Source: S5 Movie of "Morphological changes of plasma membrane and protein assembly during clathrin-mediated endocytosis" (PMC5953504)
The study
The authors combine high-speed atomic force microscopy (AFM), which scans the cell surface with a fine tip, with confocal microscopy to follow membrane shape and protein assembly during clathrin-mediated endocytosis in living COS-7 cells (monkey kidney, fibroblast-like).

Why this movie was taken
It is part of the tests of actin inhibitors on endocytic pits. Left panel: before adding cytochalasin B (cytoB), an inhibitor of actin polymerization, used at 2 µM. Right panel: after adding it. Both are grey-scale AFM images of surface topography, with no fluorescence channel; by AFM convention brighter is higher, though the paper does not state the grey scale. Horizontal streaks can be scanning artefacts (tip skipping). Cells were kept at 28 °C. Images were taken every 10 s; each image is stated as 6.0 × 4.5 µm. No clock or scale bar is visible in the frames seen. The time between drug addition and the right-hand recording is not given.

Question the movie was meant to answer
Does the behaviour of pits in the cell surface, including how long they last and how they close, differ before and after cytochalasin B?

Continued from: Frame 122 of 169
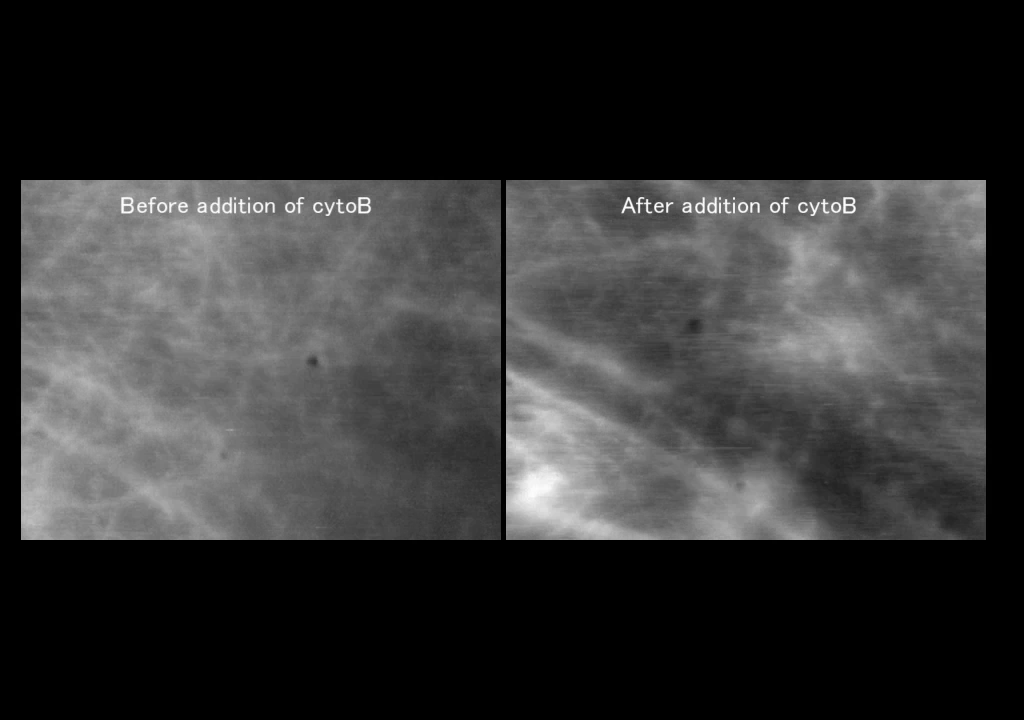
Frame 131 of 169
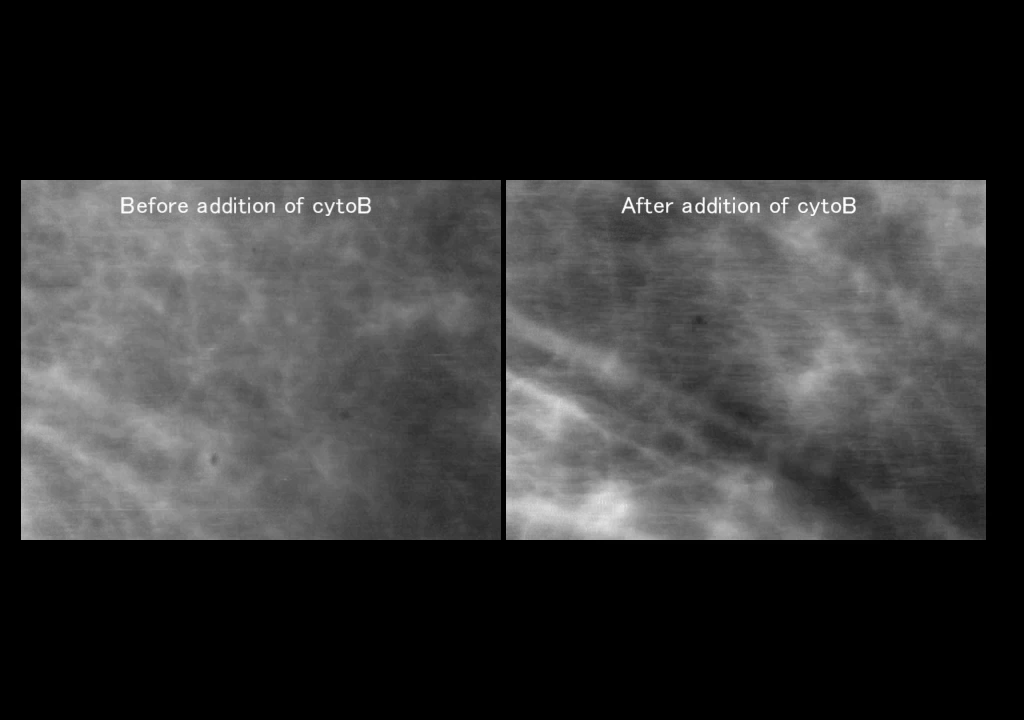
Pit turnover continues in both membranes, and one treated site again favours incomplete closure. Under cytochalasin B, the pit beyond the upper ridge, present at the start, is missing at 10–20 s, broad at 30 s, deepest at 40 s, faint at 50 s, absent at 60–70 s and back, smaller, at nearly the same place by 90 s, with no mound over it. Rapid site reuse could still explain this return.

In the untreated cell, the distinct pit is gone by 30 s. Two others are open by then: one is new, and one sits where a pit had just been lost and is already faintly back at 10 s, so short gaps occur without the drug too. Both hold through 70 s and are nearly or wholly gone by 90 s, again without an obvious mound. The pit beside the ridges stays open throughout, and a small swelling appears on one side of its mouth from about 50–80 s while it is still open, probably actin beginning to gather beside a maturing coat.

The treated cell's large mound fades while a compact one emerges about 1 µm along the ridge by 50 s and then stays. The intermediate position at 30 s suggests an organelle moving beneath the cortex, though separate bulges are possible.

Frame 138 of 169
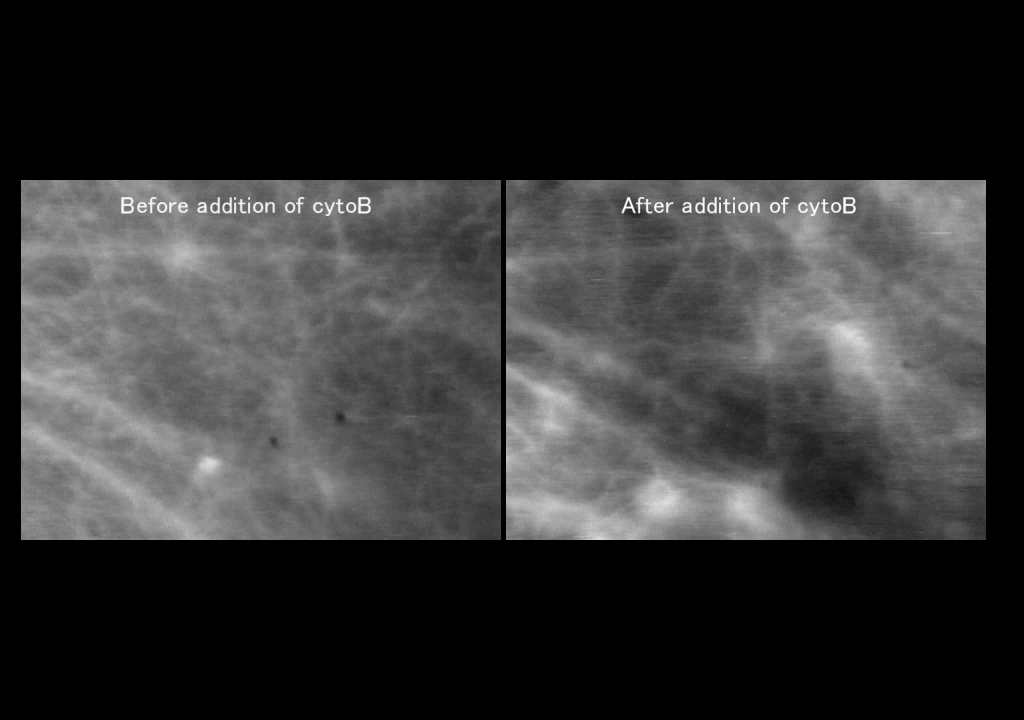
The untreated cell now shows its clearest capped closure. The maturing pit beside the ridges, followed for about 170 s, still has a small swelling on one side of its mouth. That swelling grows markedly from 20 s, expands around the still-open mouth at 40–50 s and covers it at 60–70 s. This order, one-sided rise then covering, suggests late branched actin pushing membrane across the mouth, although actin and scission remain unseen. In other COS-7 cells, about 70% of pits close by such a one-sided bulge (PMC10393992). Meanwhile one faint pit deepens and another opens by 30–40 s. Both persist uncapped, so the mound is local to the closing pit.

Under cytochalasin B, the pit beyond the upper ridge fades at 10 s, is absent at 20 s, returns in nearly the same place at 30–40 s and is gone by 50 s, with no mound. A second pit visible at 40 s is also lost by then. This again favours unstable closure, though rapid site reuse remains possible.

Two mounds now coexist on the treated cell's lowest ridge, weakening my single moving organelle reading. A broader swelling beyond the ridges compacts at 50–70 s without covering a visible pit.

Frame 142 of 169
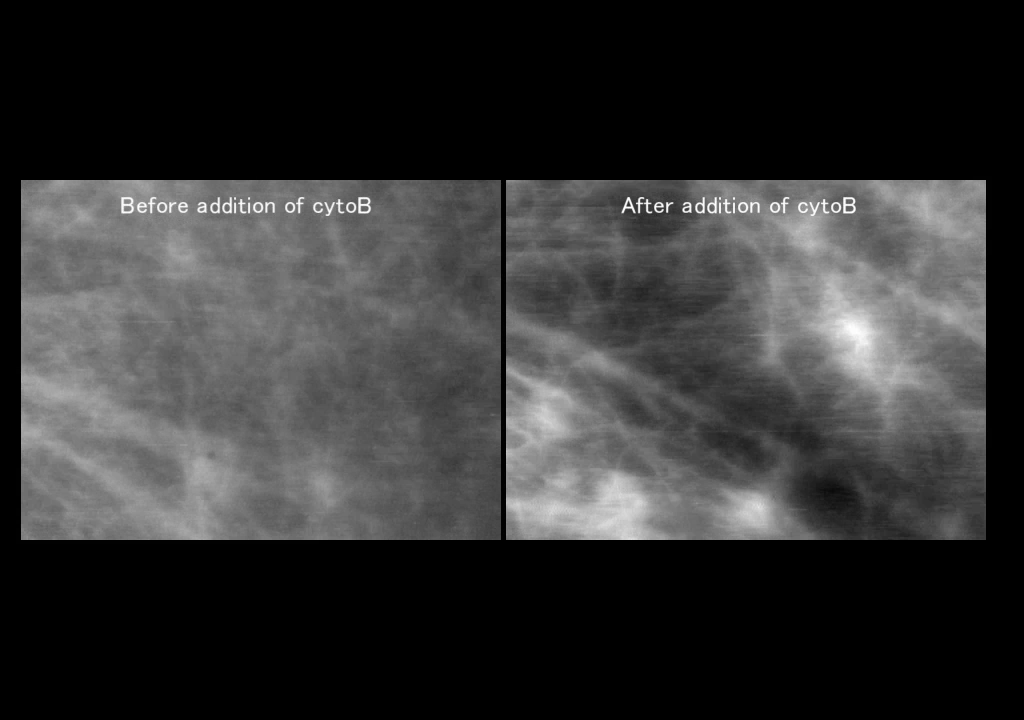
The untreated cell takes down its capping mound quickly, but the membrane there does not stay featureless. The mound is much lower at 10 s and only a broad, faint rise at 20 s, as expected if a local actin patch disassembles after closure. A small, faint pit then appears at 30–40 s, within roughly 150 nm of the capped site. It could be a new coat on a favoured spot or incomplete closure, so a mound does not guarantee a lasting seal. The two neighbouring pits are lost by 10 s and 20 s without caps, though the softer relief from 20 s means poorer tip tracking may hide shallow pits.

Under cytochalasin B, a faint pit beyond the large swelling is gone by 20 s, uncapped, and no clear pit replaces it. One mound on the lowest ridge spreads and shifts along it while its neighbour stays, suggesting separate bulges. Finer strands stand out along the upper ridge by 40 s, probably existing bundles more clearly traced. The round hollow near the lower ridge, almost 1 µm wide, is too broad for a typical coated pit and probably reflects cortical sagging.

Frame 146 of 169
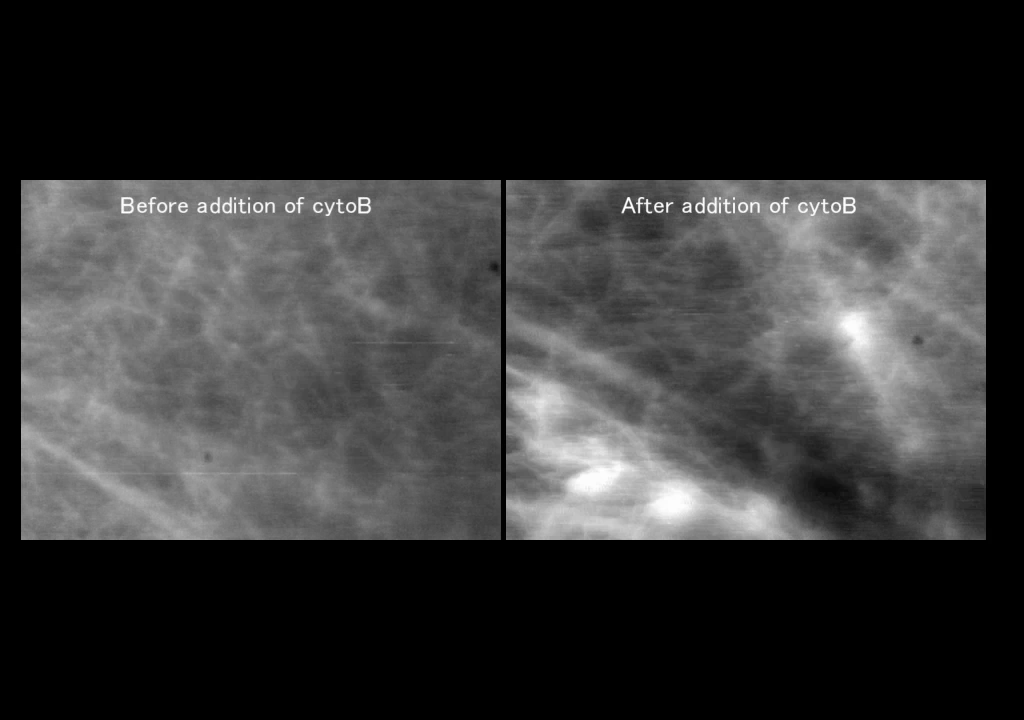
The untreated membrane keeps the small pit beside the capped site open throughout these 40 s, and it becomes slightly more distinct as the surrounding mounds sink. That persistence, about 50 s since it appeared, fits a new coat on a favoured spot a little better than incomplete closure. A second pit at the field's edge is faint at 20 s and distinct by 40 s, as expected if a maturing coat is bending the membrane.

Under cytochalasin B, a pit near the far edge is faint at 10 s, distinct at 20 s and gone by 30 s with no mound, which suggests abortive collapse, though fast scission or missed tip contact is possible. A new pit beyond the large swelling opens between 30 and 40 s, so initiation clearly continues.

Along the treated lowest ridge, a compact mound about 0.6 µm long rises within 10 s where a shallow hollow lay. The hollow was too broad for a typical coated pit, so this is probably an organelle pushing up under a compliant cortex, not capping.

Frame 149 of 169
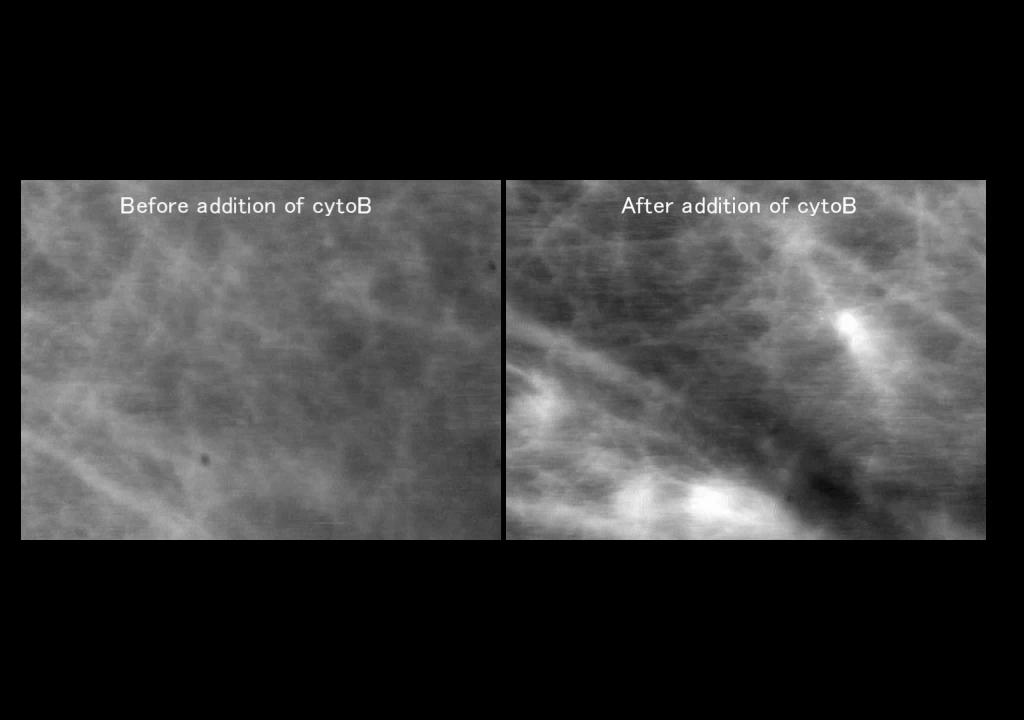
The untreated cell keeps its ridge-side pit open and makes it more distinct by 30 s, about 80 s after it first appeared. This strengthens the reading of a new, maturing coat over incomplete closure at the capped site. The pit at the field's edge stays through 20 s, then is small and faint at 30 s, so it may be starting to close; no mound accompanies it.

Under cytochalasin B, the pit beyond the large swelling is gone by 10 s, uncapped, and doesn't return through 30 s. It was seen for under 20 s, so abortive collapse seems likelier than full maturation, but topography cannot exclude scission.

The treated mound that rose so quickly is lost from its site within 10 s, while the mounds along the lowest ridge rearrange and then hold position. Such speed favours mobile organelles or cytoplasmic bulges beneath the cortex over stable actin aggregates, though their identities cannot be traced. The large swelling's trailing arm also recedes by 30 s, leaving a compact core.

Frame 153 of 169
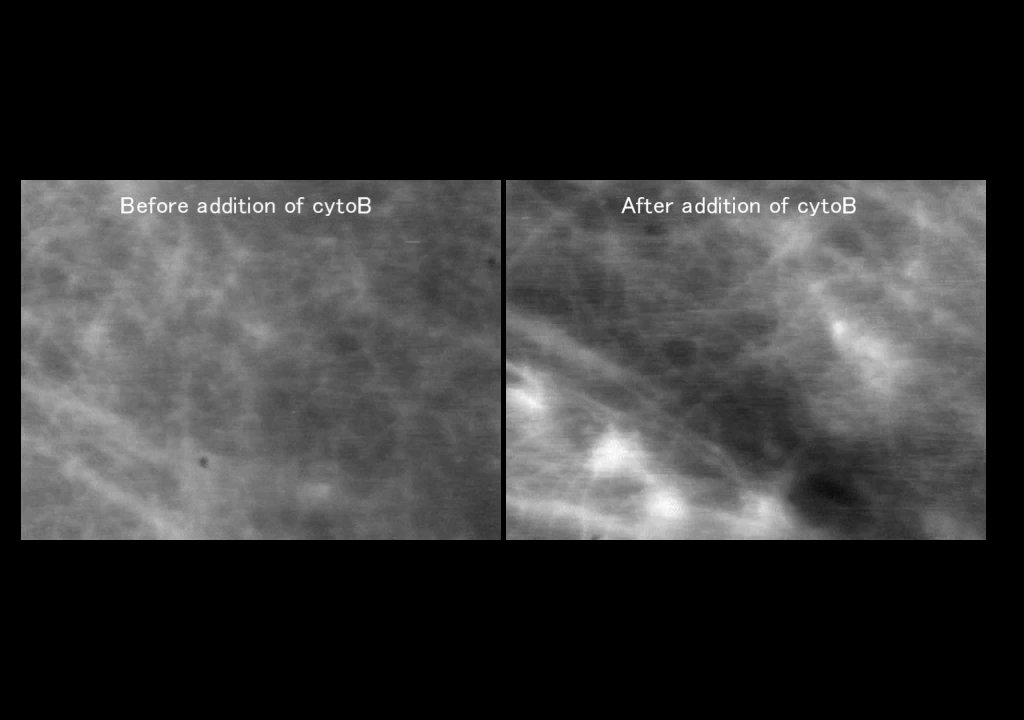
The untreated cell still has not closed its ridge-side pit. The pit stays distinct with no mound over it, about 120 s after it was first seen, which further favours a maturing coat over a leaky seal at the capped site. By contrast, the higher pit at the field's edge is missing at 10–30 s and back at 40 s, while a lower one there is gone by 40 s. Return of a pit after a gap is therefore not unique to cytochalasin B, though the scan edge makes such losses uncertain.

Under the drug, no new pit of typical size is clear; the round hollow between the ridges, over 300 nm wide, is probably cortical sagging. The mounds near the lowest ridge are what move. One becomes compact and shifts about 0.5 µm away from the ridge, mostly within 20 s, and its elongated neighbour resolves into two by 30–40 s. Fine strands meet the first mound, so organelles pressing through or tethered to a remodelling cortex seem likely. The large swelling meanwhile flattens and spreads.

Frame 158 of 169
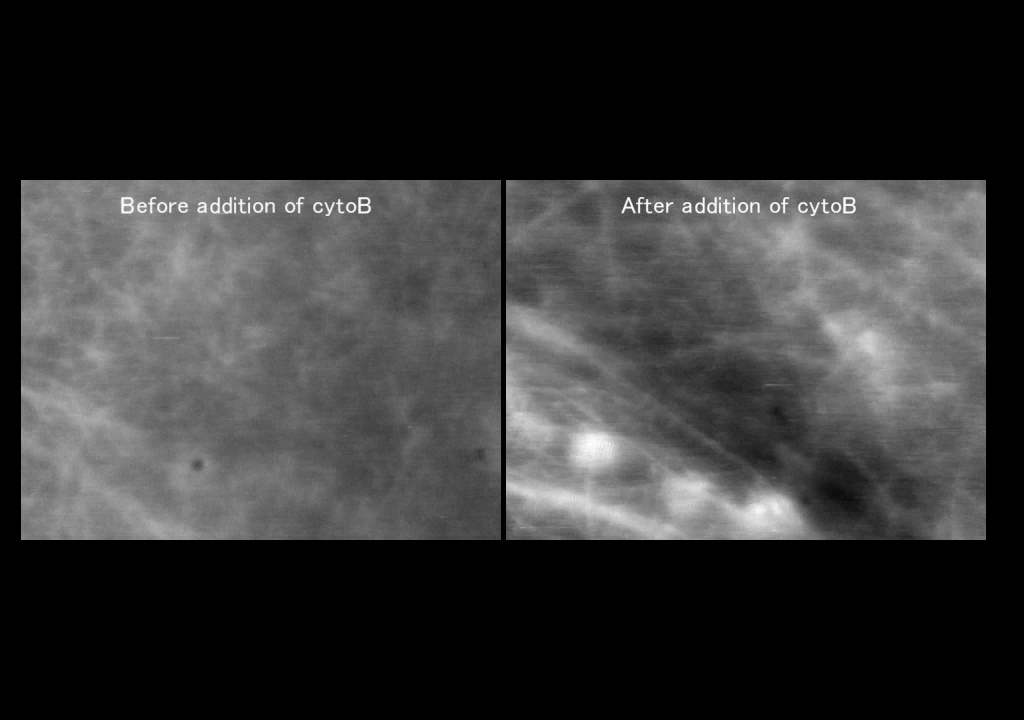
The untreated cell still holds its ridge-side pit open and uncapped, about 170 s after it was first seen, so long residence is clearly possible without the drug. At the field's edge, a pit deepens at 10 s, stays through 30 s, becomes faint at 40 s and is essentially gone by 50 s with no mound, while a lower one opens and is distinct by the end. Capping is therefore not needed for every pit to disappear.

Under cytochalasin B, a small pit below the lowest ridge is distinct only at 10 s, probably an abortive site. Another opens inside the dark hollow between the ridges by 40 s and remains at 50 s, so pit initiation continues.

The treated cell's compact mound moves roughly 0.2 µm toward the lowest ridge by 20 s, then back by 40 s, with a fine strand still joining it to the ridge. This supports an organelle tethered to, or moving along, a filament over a fixed actin aggregate. The large swelling continues to subside.

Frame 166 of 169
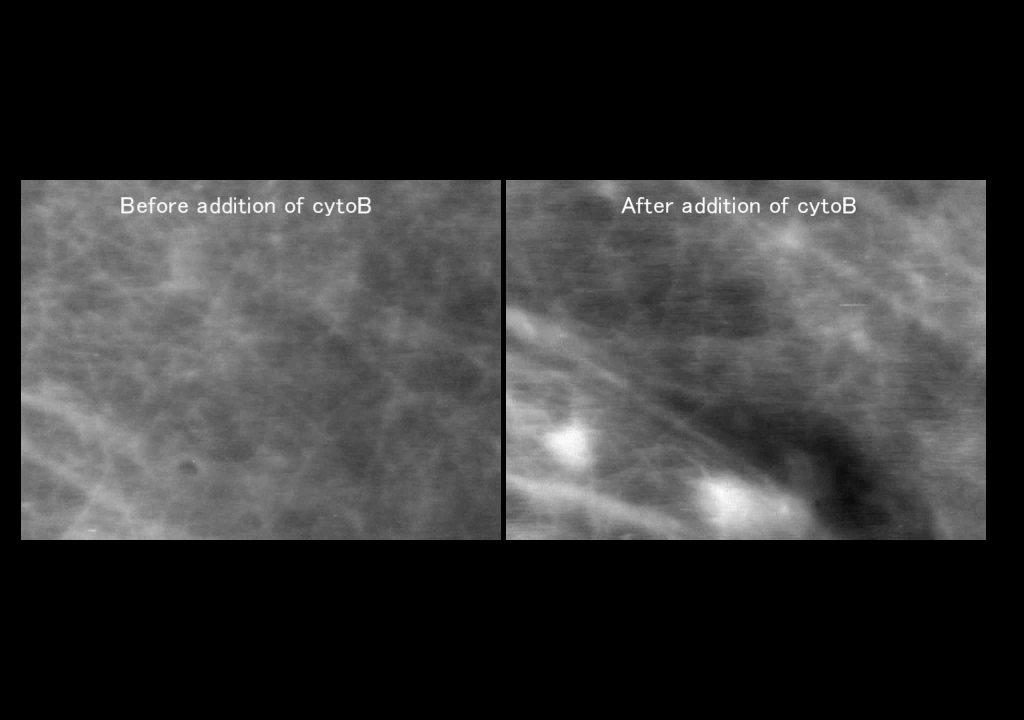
The untreated cell still keeps its ridge-side pit, now about 250 s after it was first seen. The mouth becomes shallower and wider by 80 s, although the mesh around it is traced at least as sharply as before, so the pit itself has probably changed. This may be the start of closure or flattening, but no mound covers it yet. At the field's edge, the lower pit deepens through 60 s and an upper one becomes distinct by 50 s. Both are lost by 80 s without clear mounds, and because they go together, a missed scan at the edge is as likely as closure.

Under cytochalasin B, the pit in the hollow is absent at 10–20 s, back at 30 s, deepest at 40 s and gone uncapped by 50 s, which again fits unstable closure. A faint pit beyond it shows at 50–60 s, so initiation continues.

The treated mounds at the lowest ridge draw into one by 70 s. This and the compact mound then shift 0.2–0.3 µm in opposite directions within 10 s, which rules out simple drift and suggests separate, mobile organelles. The large swelling has almost flattened.

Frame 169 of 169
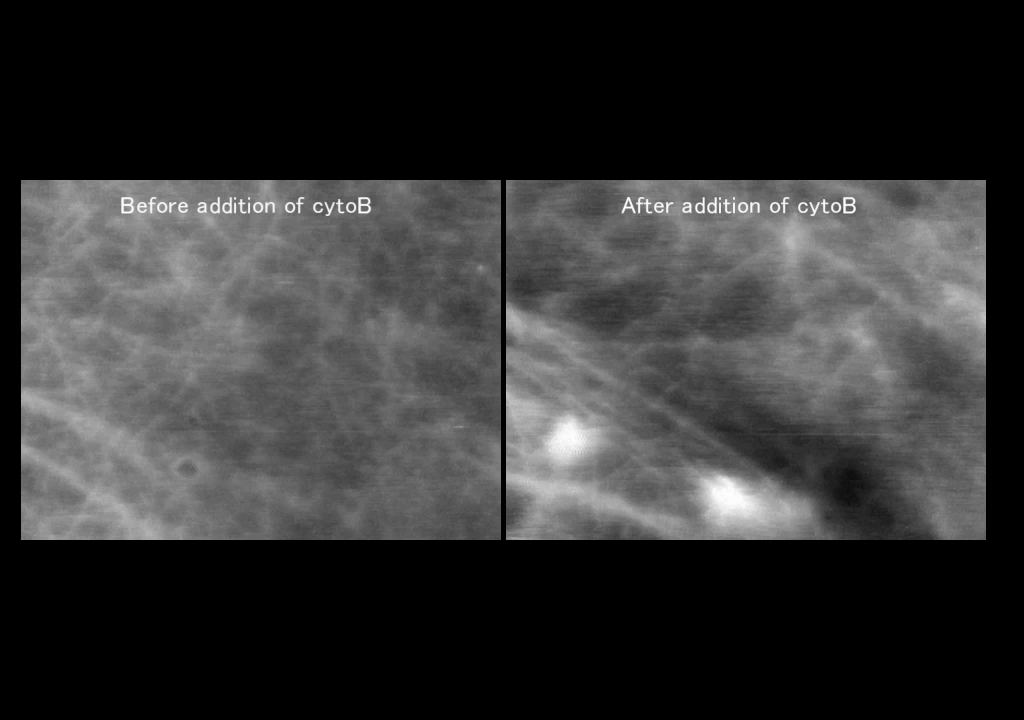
The untreated cell holds its ridge-side pit open to the end, about 280 s after it was first seen, and caps one more. The upper pit at the field's edge, lost just before this interval, is replaced by a compact mound at 10 s that shrinks through 30 s. Its loss was therefore a real closure, with the swelling seen a scan after the mouth disappeared. The ridge-side pit stays shallower and wider than it was a minute earlier, with a faint raised rim all around it. It may be flattening or starting a slow, even closure, and the rim could be cortical actin gathering around the coat, but nothing covers the pit.

Under cytochalasin B, a small pit beyond the upper ridge is distinct at 10 s and gone at 20 s with no mound in its place. It lies within about 100 nm of the faint pit seen half a minute before, so it is probably the same site opening again. A separate compact mound farther out also lasts a single scan, too brief to assign. The two large mounds near the lowest ridge stay put, the lower one compacting.

Overall, 2 µM drug leaves pit initiation intact. Lasting closure under a mound was seen only before it, and treated sites opened repeatedly in short spells. This suggests that actin growth makes closure stick, although some untreated pits also close uncapped or return.

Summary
The plasma membrane of a COS-7 cell lies on an actin cortex, and clathrin coats, cargo adaptors and dynamin turn small patches of it into vesicles. In other COS-7 cells, most pits close under a one-sided membrane bulge that depends on Arp2/3 (PMC10393992). Here both membranes opened and lost pits throughout the 28 min. Before the drug, about 11 of 24 pits gave way to a small mound, at about 50, 390, 440–450, 500, 740–750, 1,100, 1,360 and 1,660 s. The clearest mound rose beside the mouth at about 1,260–1,300 s, covered it at 1,360 s and had nearly subsided by 1,390 s. These steps suggest a short burst of actin pushing membrane over the pit, although actin and scission are not visible; at two sites the mound was seen only after the mouth had gone. Other untreated pits disappeared without a mound. After cytochalasin B, pits still opened, but from the start many vanished and returned at nearly the same site every 40–50 s. The thick ridges, probably stress fibres, persisted, while the finer mesh and large mounds remodelled.

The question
The movie answers largely. Pit initiation survives 2 µM cytochalasin B (frames 122, 158). How pits close differs: lasting capping appears only before the drug (frames 4–6, 38–46, 50–53, 75–80, 110–112, 132–138, 165–169). Repeated uncapped loss and return dominates after it (1–30, 23–45, 43–62, 66–91, 121–136). Of the sites followed through time, 2 of 19 untreated ones reopened against all 13 treated ones, and a typical open spell was about 60 s before and 20 s after. Treated sites were out of step, so whole-field loss of tip contact does not explain it. The contrast is incomplete: the treated sites were chosen because they recurred, some treated pits were seen only once, and some untreated pits returned (67–70, 98–106, 122–124, 150–153). The longest-held pits, about 170 s and 280 s, were untreated. In a companion cytochalasin B recording, several pits stayed open for 80 s or more and closed uncapped without such blinking. With one recording per condition and unknown drug timing, causation and the generality of the rhythm remain unsettled.

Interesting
1. Treated sites reopened with a period of 40–50 s, and one drifting site probably did so for about 440 s (frames 49–93). A coat that cannot seal may open and shut, or new pits may restart there. Confidence is high for the recurrence and moderate for one persistent coat. AFM with fluorescent clathrin and a pH-sensitive cargo would separate these.

2. The untreated membrane opened a pit within about 150 nm of a just-capped site (1,400 s), and it lasted 280 s, becoming shallower and wider with a faint rim in the last 30–40 s. It could be a reused endocytic hot spot or, less likely, a leaky seal; the late change could be flattening or slow closure. Confidence is moderate for reuse and low for the rim. Imaging Arp2/3 or cortactin with the AFM, with and without CK-666, would test this.

3. The treated cell's large mounds moved independently near the lowest ridge, often beside fine strands, and two shifted in opposite directions within 10 s. They may be organelles pressing against a weakened cortex. Confidence is moderate that they are mobile and low on identity. Organelle dyes, nocodazole and drug washout would help.

